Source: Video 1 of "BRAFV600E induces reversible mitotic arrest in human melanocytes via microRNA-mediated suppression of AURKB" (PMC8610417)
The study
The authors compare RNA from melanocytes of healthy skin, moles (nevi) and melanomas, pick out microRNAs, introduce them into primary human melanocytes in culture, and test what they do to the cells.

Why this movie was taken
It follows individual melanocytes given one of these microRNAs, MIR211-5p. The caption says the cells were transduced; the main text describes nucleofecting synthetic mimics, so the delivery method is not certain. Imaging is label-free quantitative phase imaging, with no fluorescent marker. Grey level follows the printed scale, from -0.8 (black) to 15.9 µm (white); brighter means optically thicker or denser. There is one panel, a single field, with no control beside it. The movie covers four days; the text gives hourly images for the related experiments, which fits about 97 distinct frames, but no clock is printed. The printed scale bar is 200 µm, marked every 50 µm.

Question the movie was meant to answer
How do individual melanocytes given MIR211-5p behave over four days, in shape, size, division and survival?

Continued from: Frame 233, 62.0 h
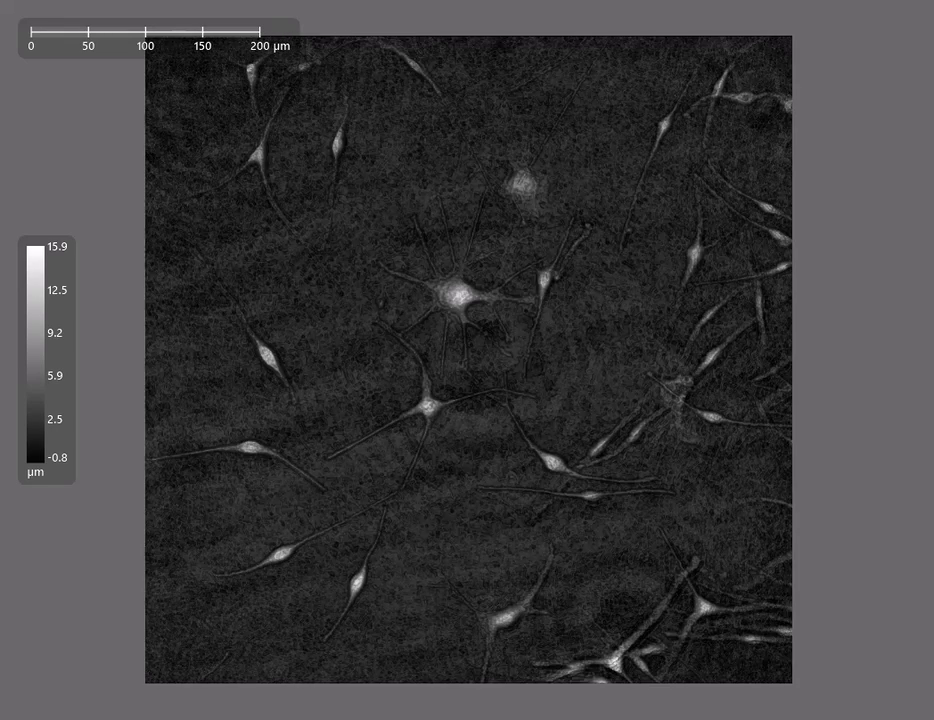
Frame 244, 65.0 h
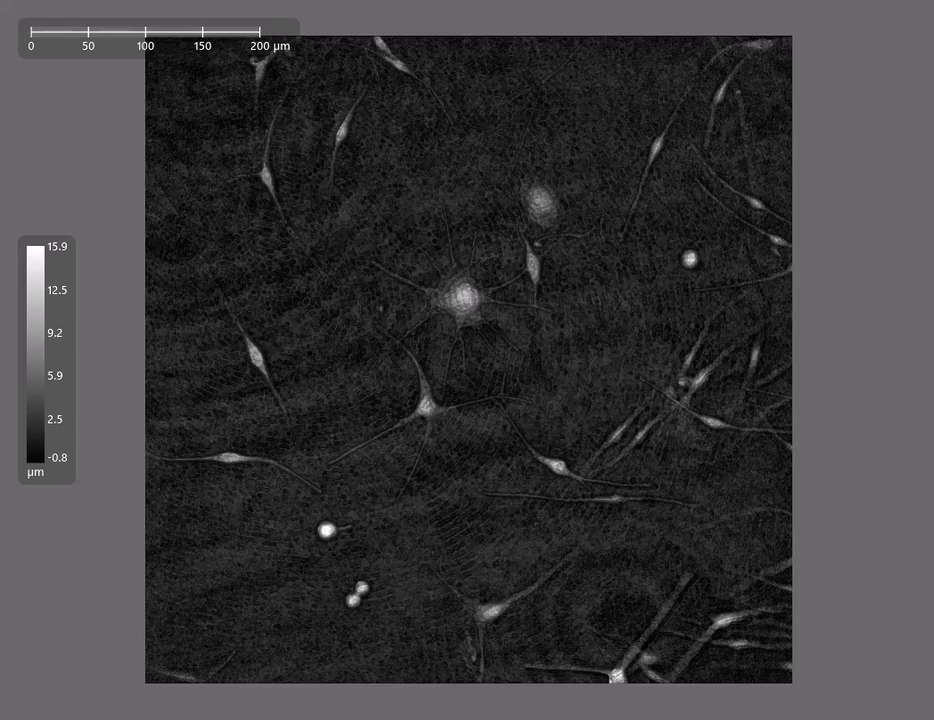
The melanocytes resume division, with three cells that were spread at 63.9 h rounding by 65.0 h. The lower of two bipolar cells at lower left has already become two touching spheres, side by side along the parent's former long axis, so retraction, rounding and furrowing fit within about an hour. That alignment suggests the elongated interphase shape helped orient the spindle. Its neighbour is now a bright sphere roughly 65 µm along its former long process, with a short stub left, so retraction probably pulled the body toward that anchored side. A right-hand bipolar cell rounded almost in place. Both single spheres are probably mitotic, though daughters are needed to exclude death.

The large central cell stays undivided, its thick dendrite bases giving way to a thin, spread skirt with fine dendrites. The compact upper-centre cell becomes oval and shifts about 25 µm, which favours a living cell without proving it.

MIR211-5p has not abolished mitotic entry by 65 h; slowed cycling remains possible.

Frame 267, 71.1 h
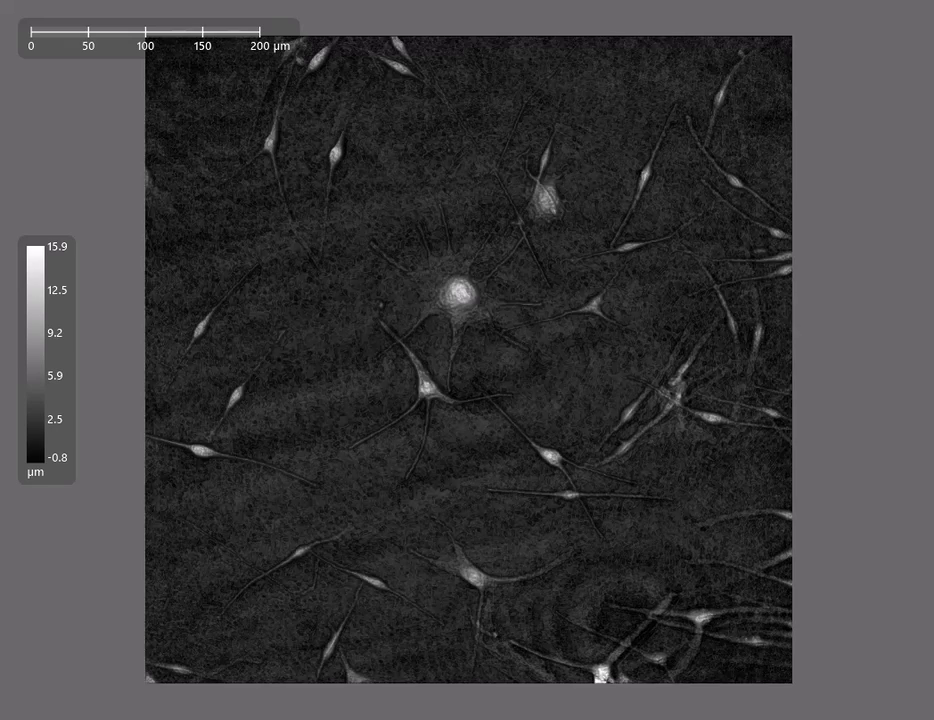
The melanocytes pass through a cluster of divisions, and both single spheres left in doubt at 65.0 h now read as mitoses. By 66.1 h the lower-left sphere has become a spread daughter beside a smaller, still-round sibling, so daughters can re-adhere at different speeds; together with the neighbouring pair it leaves four spread cells. The right-hand sphere probably divided too, giving way to small spread cells.

Two more parents follow. The bipolar cell under the compact upper-centre cell rounds by 66.1 h and is two cells by 67.1 h. The left spindle, spread at 67.1 h, is a sphere by 67.9 h and two spreading daughters by 69.0 h, which are bipolar by 70.1 h. A further sphere in the right-hand cluster at 69.0 h has untraced daughters.

One upper-centre daughter crawls against the compact cell, while the large central cell's body thickens without dividing. It has not rounded for mitosis and keeps its dendrites, so it is still growing in interphase or approaching mitosis.

MIR211-5p has not prevented cytokinesis in these cells; chance clustering or shared ancestry could explain the timing.

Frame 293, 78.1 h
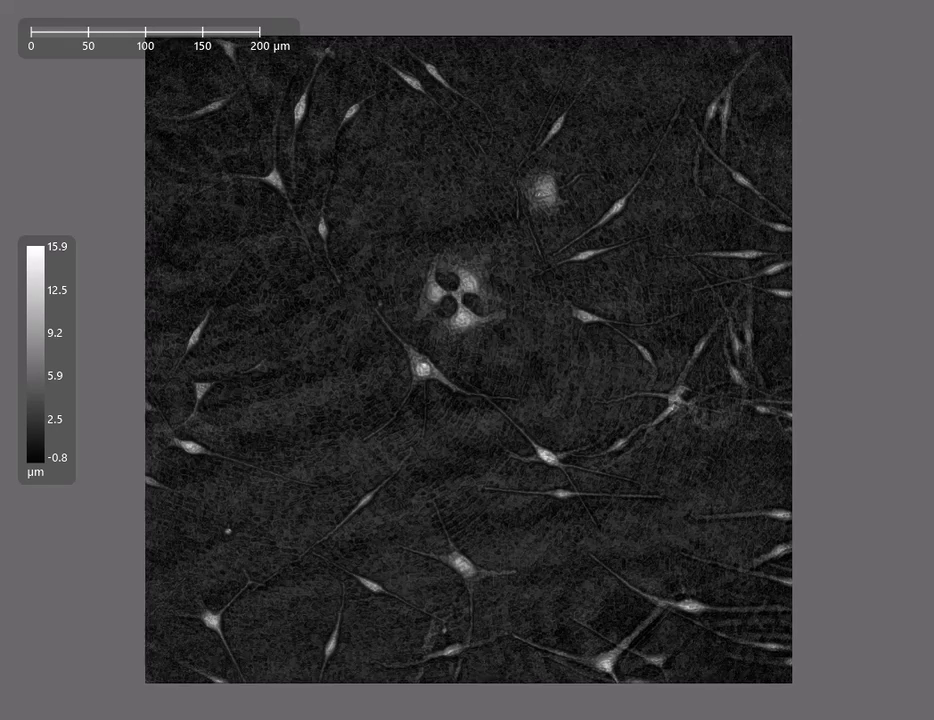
The large central melanocyte has finally entered mitosis, and it appears to be dividing abnormally. It kept its radiating dendrites through 75.7 h, by which time it had grown more than threefold in integrated optical thickness since 10 h. By 77.0 h it had withdrawn them into one very thick sphere about 30 µm across, holding several times the mass of an ordinary mitotic melanocyte here, and by 78.1 h it shows three lobes around a narrow centre, separated by three gaps and fringed by a thin skirt. That geometry suggests tripolar cleavage with respreading at the outer edges. In other systems, tetraploid cells with extra centrosomes form such spindles when they fail to cluster them (PMC3208627), and this cell's size fits polyploidy, so an earlier failed cytokinesis is plausible. Vacuolation, death or phase-reconstruction error in so thick a body remain possible, as does refusion.

Other cells divide normally. A slender upper-left cell is a sphere at 74.6 h, two bodies by 75.7 h and bipolar daughters by 77.0 h, now about 100 µm apart. A slender cell beside the right-hand cluster, spread at 75.1 h, is two spheres at 75.9 h. The compact upper-centre cell stays undivided.

One clear cell without a control cannot tie a division error to MIR211-5p.

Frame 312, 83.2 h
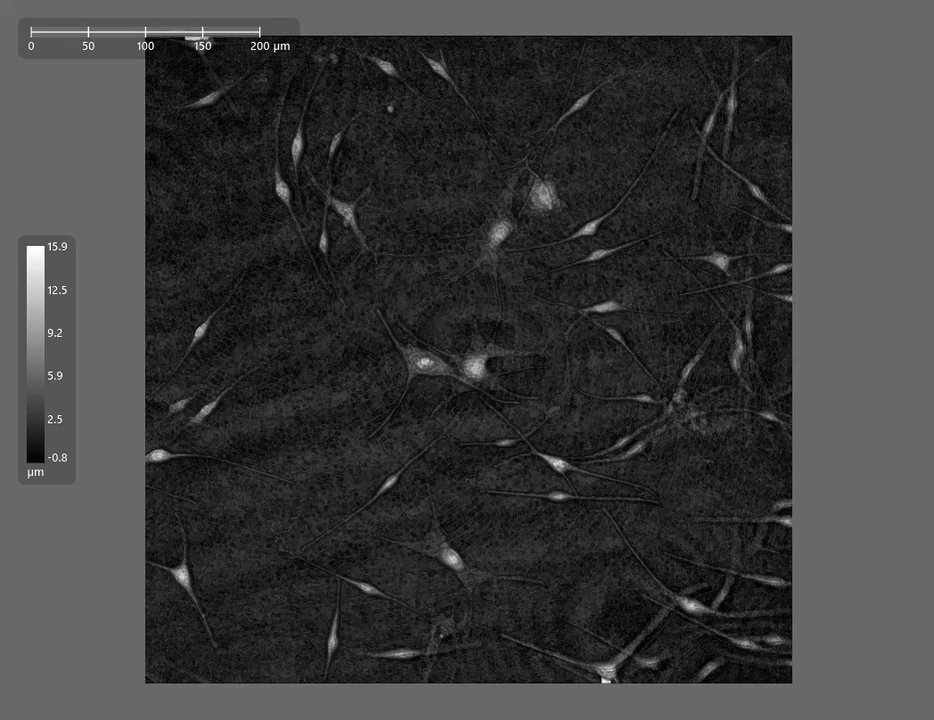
The large melanocyte has cleaved three ways, so its tripolar furrowing was real, and vacuolation, death or phase error can be dropped. By 79.7 h three separate bodies ring the parent's former position, and all three remain attached and motile at 83.2 h, with no visible refusion. Whether abscission is complete is another matter: the left daughter crawls about 60 µm after 80.8 h into the upper-left group, the right one moves toward the compact upper-centre cell, and the lower one settles against the branched cell, but a fine strand joins left and right, and a thin process runs from the right daughter toward the lower one. Either could be an unsevered bridge or an ordinary process.

The left daughter holds only about a fifth of the combined integrated optical thickness, so inheritance was unequal. In other systems tripolar division usually gives aneuploid progeny that often arrest or die later; neither ploidy nor later fate is visible here. This event fits a mitotic or earlier cytokinetic fault, but cannot be assigned to MIR211-5p.

The upper-left branched cell becomes bipolar, and a second cell at the left crawls in from the edge.

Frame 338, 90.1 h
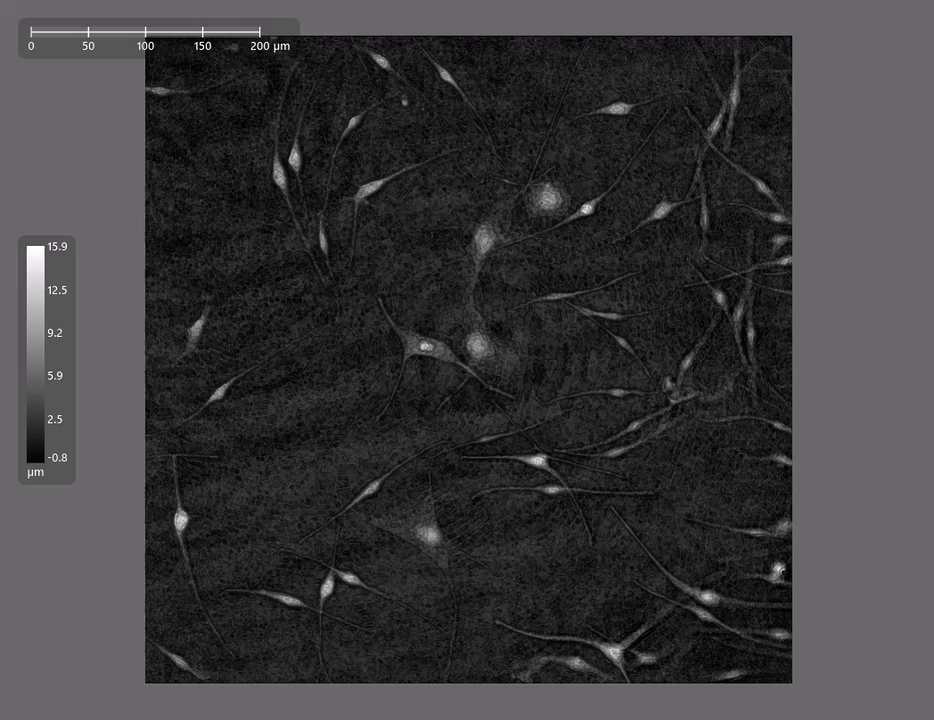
The melanocytes still complete divisions late in the recording. A branched right-hand cell, spread at 83.2 h, is a bright sphere at 84.2 h; by 85.6–86.6 h slender cells lie above and below its site, probably its daughters, though crowding blurs the lineage. A bipolar right-central cell thickens through 87.7 h, is a bright sphere at 88.0 h and has been replaced by two separating cells by 89.0 h, both bipolar by 90.1 h. Rounding, furrowing and first respreading thus took under two hours. A new bright, uneven body at the lower right could be mitotic or dying.

All three tripolar daughters survive about 12 h after cleavage began, but differently. The left one polarises into a long bipolar cell. The other two stay compact with diffuse skirts, and the lower one loses its side lamella. A fine process has linked the right daughter to the lower one since about 85 h, so these two may never have fully separated. The left–right strand is no longer visible, so it either severed or retracted. Unequal chromosome inheritance may explain the difference, but this is a guess.

The compact upper-centre cell remains undivided. MIR211-5p has not abolished division by 90 h; slowing cannot be judged.

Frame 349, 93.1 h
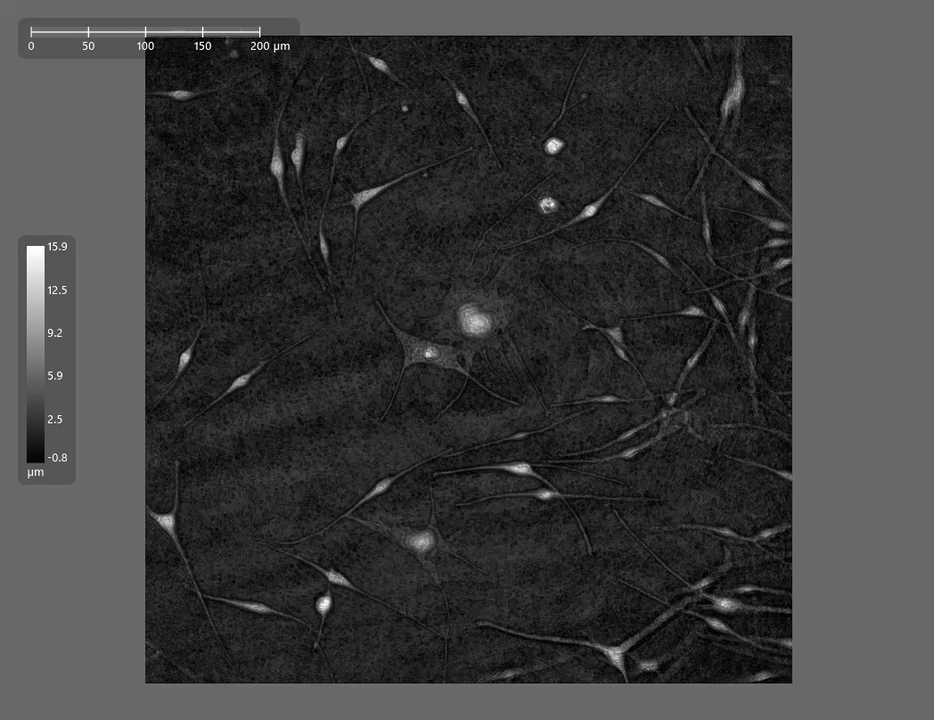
Two of the three tripolar daughters have come back together, so the abnormal division may be partly reversing. The right daughter slides down its process into contact with the lower one by 91.2 h, and from 92.0 h a single thick, faintly bilobed body sits there in a shared skirt, with about the summed optical mass of the two, so neither was lost. Refusion through an unsevered bridge would make a multinucleate cell, but one cell lying on the other could look alike.

The compact upper-centre cell, undivided for over two days, loses its skirt between 91.2 and 92.0 h and shrinks to a lumpy sphere with nearly half its former integrated optical thickness. Melanocytes that round for mitosis here keep theirs, so this loss, with no daughters at 93.1 h, favours death over a late mitosis.

Other melanocytes keep cycling. A bipolar right-hand cell, spread at 91.2 h, is two small branched bodies by 92.0 h and two bipolar daughters about 50 µm apart by 93.1 h. An upper cell and a lower-left cell have newly rounded, probably for mitosis. MIR211-5p's role stays untestable without a control.

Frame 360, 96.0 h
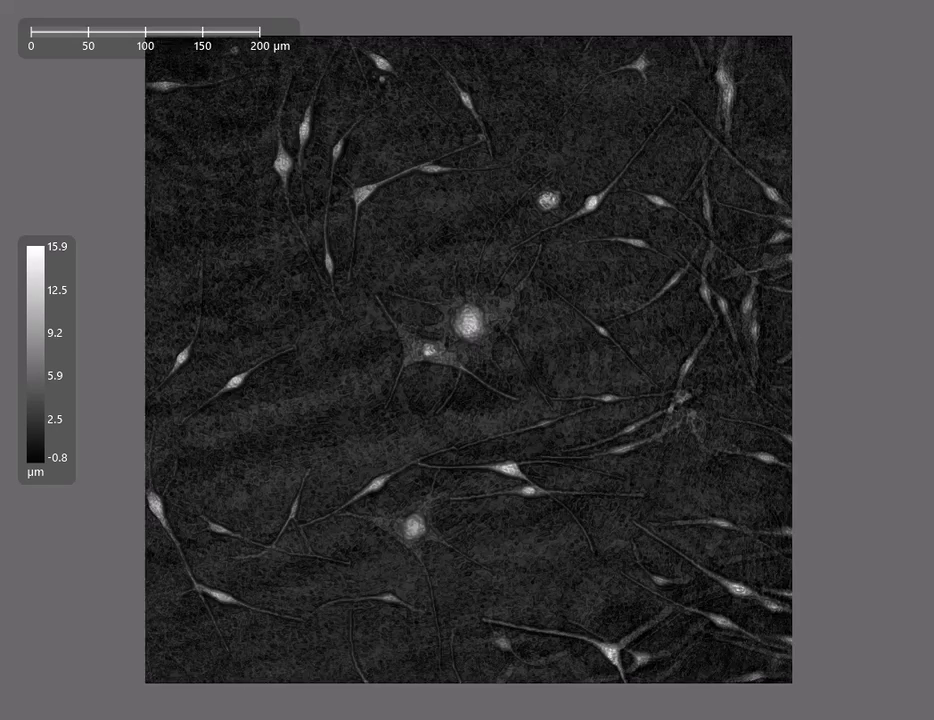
The melanocytes are still dividing as the four days end, and both cells newly rounded at 93.1 h were mitotic. By 94.1 h each has given two spreading bodies. The upper pair separate: one daughter becomes bipolar and reaches the branched cell on the left, while the other crawls to the upper edge. In the lower-left pair, a neighbour, spread at 93.1 h, is a sphere by 94.1 h and probably divides before 95.5 h, as four slender cells soon occupy the area, one then leaving below.

The rejoined tripolar daughters remain one thick, increasingly round body, which favours refusion over brief overlap, though nuclei cannot be seen. The compact upper-centre cell stays granular and duller, without daughters, so it is probably dying, but it has not fragmented.

More than twice the starting number of cells are now in view, including migrants and landed cells. Cells given MIR211-5p can thus divide, survive and stay dendritic; whether it slows cycling or causes the abnormal division needs a control.

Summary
Primary melanocytes extend cytoskeleton-supported dendrites, crawl by pulling the cell body along them, and usually retract them to round up for mitosis. From the first hour, these cells migrated and remodelled, with some bodies sliding tens of µm while dendrite tips stayed anchored. Division began by about 10–12 h and recurred at 13–20, 31–44, 55–59, 65–71, 74–78 and 84–96 h, with quieter stretches between. Rounding and furrowing typically took about an hour, and daughters became bipolar within a few hours.

One large central cell grew more than threefold without dividing until 77.0 h, alternating between polarised and star-like shapes. It then cleaved three ways, and two products probably refused by 92.0 h. Three unequal bodies that appeared together at 31.0 h may be an earlier three-way division of another giant cell, or cells that landed. One of them, the compact upper-centre cell, never divided and was probably dying from 92.0 h. Visible cells rose about threefold, from roughly 20, through division plus migration and possibly landing.

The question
The movie answers partly. Many of these melanocytes stay motile and dendritic and divide until the end (11.8, 43.9, 57.0, 71.1 and 96.0 h). Survival is mostly good, with one probable death late on. Behaviour is very uneven, however. While neighbours divided, a central branched cell went undivided from about 10 h to the end, gaining no clear mass but flattening late, and two thin bipolar cells near it did not divide for at least 74 h. The giant central cell skipped division until 77 h, then divided abnormally. The population is therefore not uniformly arrested, but a subset that is arrested or has a mitotic fault is possible. With no control, no readout of MIR211-5p level in each cell and only one field, neither slowed division nor a causal effect of the microRNA can be judged.

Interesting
1. Tripolar cleavage of an outsized cell followed by apparent refusion (77.0–96.0 h) could mean that a polyploid cell with extra centrosomes failed abscission. Cleavage is near certain, refusion moderately so; cause is unknown. A second giant cell may have done the same off camera before 31.0 h. Imaging labelled histones, centrosomes and membrane, with control mimics, would test this. If MIR211-5p is responsible, restoring repressed cytokinesis regulators should rescue division; Aurora B, which controls furrowing and abscission in other cells (PMC3411112), is one guess.

2. The compact cell stayed undivided for over two days while enlarging, then lost nearly half its optical mass within about an hour without fragmenting. It could have been arrested, senescent or damaged before dying; confidence in non-division is high, in death moderate. A cell-cycle reporter with caspase and membrane-integrity dyes would separate these, and would show whether the other undivided cells are quiescent or arrested.

3. Two touching daughters formed along their parent's former long axis at 65.0 h, and a dividing cell kept a fine process at 36.9 h. Interphase shape and retained adhesions may orient mitosis; this is suggestive only. Measuring spindle angles on micropatterned lines, with adhesion inhibited, would test it.

